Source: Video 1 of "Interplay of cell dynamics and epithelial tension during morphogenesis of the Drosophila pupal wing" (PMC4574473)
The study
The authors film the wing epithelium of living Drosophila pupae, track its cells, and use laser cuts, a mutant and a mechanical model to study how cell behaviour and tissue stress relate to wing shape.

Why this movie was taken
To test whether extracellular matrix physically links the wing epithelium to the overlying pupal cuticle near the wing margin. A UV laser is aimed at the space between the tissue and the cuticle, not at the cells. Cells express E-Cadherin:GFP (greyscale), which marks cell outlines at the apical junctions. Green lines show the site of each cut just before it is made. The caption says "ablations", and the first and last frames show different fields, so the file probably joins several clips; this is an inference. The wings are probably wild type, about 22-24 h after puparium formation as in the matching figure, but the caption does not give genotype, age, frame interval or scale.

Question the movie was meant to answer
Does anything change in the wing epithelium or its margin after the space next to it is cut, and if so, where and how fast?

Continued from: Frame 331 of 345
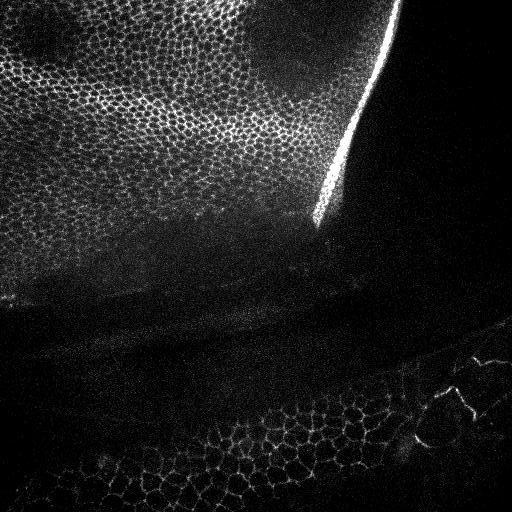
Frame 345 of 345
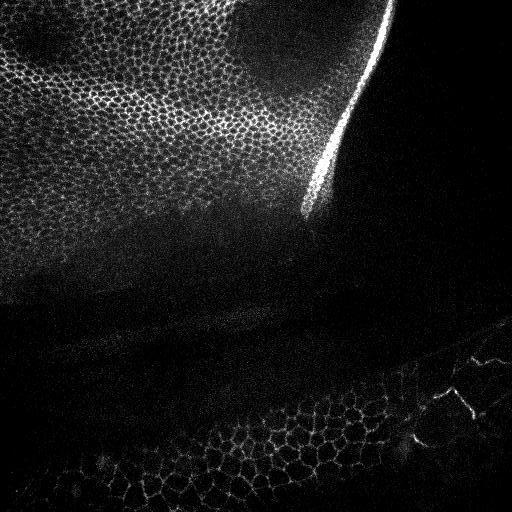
The epithelium keeps retracting after the last cut, again slowing as a viscoelastic sheet would while spending stored tension. The visible tip of the margin moves about one and a half to two cell diameters, proximally and away from the cut long side. Roughly a quarter of this comes in the first two frames and about half by the fifth. The rest is slower but has not stopped, so hinge pull may contribute.

Higher on the distal margin, retraction is only about half to one cell, so the freed edge bends slightly concave. Nearby blade cells follow by about one cell while the outside epithelium stays put. The long side's traces fade, probably because it sinks or tilts. In-focus E-Cadherin outlines stay closed, and nothing rebounds to suggest re-tethering.

Across the movie, cutting the gap repeatedly released the nearby margin while neighbouring stretches held. This supports tension-bearing matrix linking wing to cuticle, although its identity is not shown. Laser-induced contraction is not excluded, but the two early passes at the corner that moved it by at most a third of a cell make it less likely.

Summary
The wing blade behaves as a continuous, E-Cadherin-joined sheet held outward at its margin by something in the gap beneath the cuticle. In other work, hinge contraction pulls the blade proximally while matrix containing Dumpy resists it (PMC7617321, PMC10843330); neither is visible here.

Cutting the gap released the distal margin by four to six cell diameters in the first image after the cut (frame 13), and cells lost much of their proximal-distal elongation. Retraction slowed by frame 60, and a second cut released it by about two more cells (frame 73).

The view then moved along the same wing to a corner. Two passes along one line left it within a third of a cell of its place; the third released it (frame 158). Further cuts there gave more retraction (frames 190, 206 and 244), and freeing the sharp bend moved it six to seven cells (frame 266). After another move over the same wing, cuts freed the remaining end and the adjoining long side (frames 309 and 331).

Wherever it was followed, each fast response slowed, as in a viscoelastic sheet relaxing. Uncut stretches moved less and formed bends. The margin never rebounded, and in-focus junctions stayed closed.

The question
Yes: the margin retracts inward beside most cuts, carrying blade cells with it, while uncut stretches and structures outside the wing move little. The clearest evidence is in frames 13, 73, 158, 244, 266 and 309; frames 56, 116, 232, 297 and 345 show the slowing tails.

The movie answers where clearly, but how fast only partly. Cut markers are held stills, so each snap is already present in the first image after the cut, and much of the rest follows over the next several images. Without a frame interval or scale I cannot give a speed. It supports a load-bearing link to the cuticle, but does not identify the matrix or show what pulls on the tissue. The two nearly ineffective passes argue against contraction caused simply by the laser, but do not exclude it. A mock cut farther away would help.

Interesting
1. At the corner, three passes along the same line gave almost nothing, almost nothing and then a release of about two cells (frame 158); a fourth gave little (frame 190), and the largest response short of cutting the bend came when the line moved to a fresh stretch (frame 244). Load may be shared among many links that yield only when enough are cut, and each stretch may hold its own load. Moderately likely, because laser depth and energy are unknown. Test: image tagged Dumpy in three dimensions while cutting at defined depths and lengths.

2. The long side slid about two and a half cells proximally (frame 309), then about four (frame 331), but less than one inward each time. Tension there may run mainly along the wing's long axis, or remaining attachments may permit sliding. Moderate confidence, because this edge is poorly focused. Test: make matched cuts in the gap along both edges and compare recoil direction and initial speed.

3. When the bend was freed, blade cells behind it moved four to five cells with the margin (frame 266) and about three more afterwards (frame 297), while their mesh shortened by only about 8% in the first snap. The distal sheet seems to slide largely as one piece, so much of the shortening probably lies further proximally. The motion is clear; where the shortening goes is a guess, and lost outlines nearby may hide folding. Test: image the whole blade and hinge in fast z-stacks during the same cut.

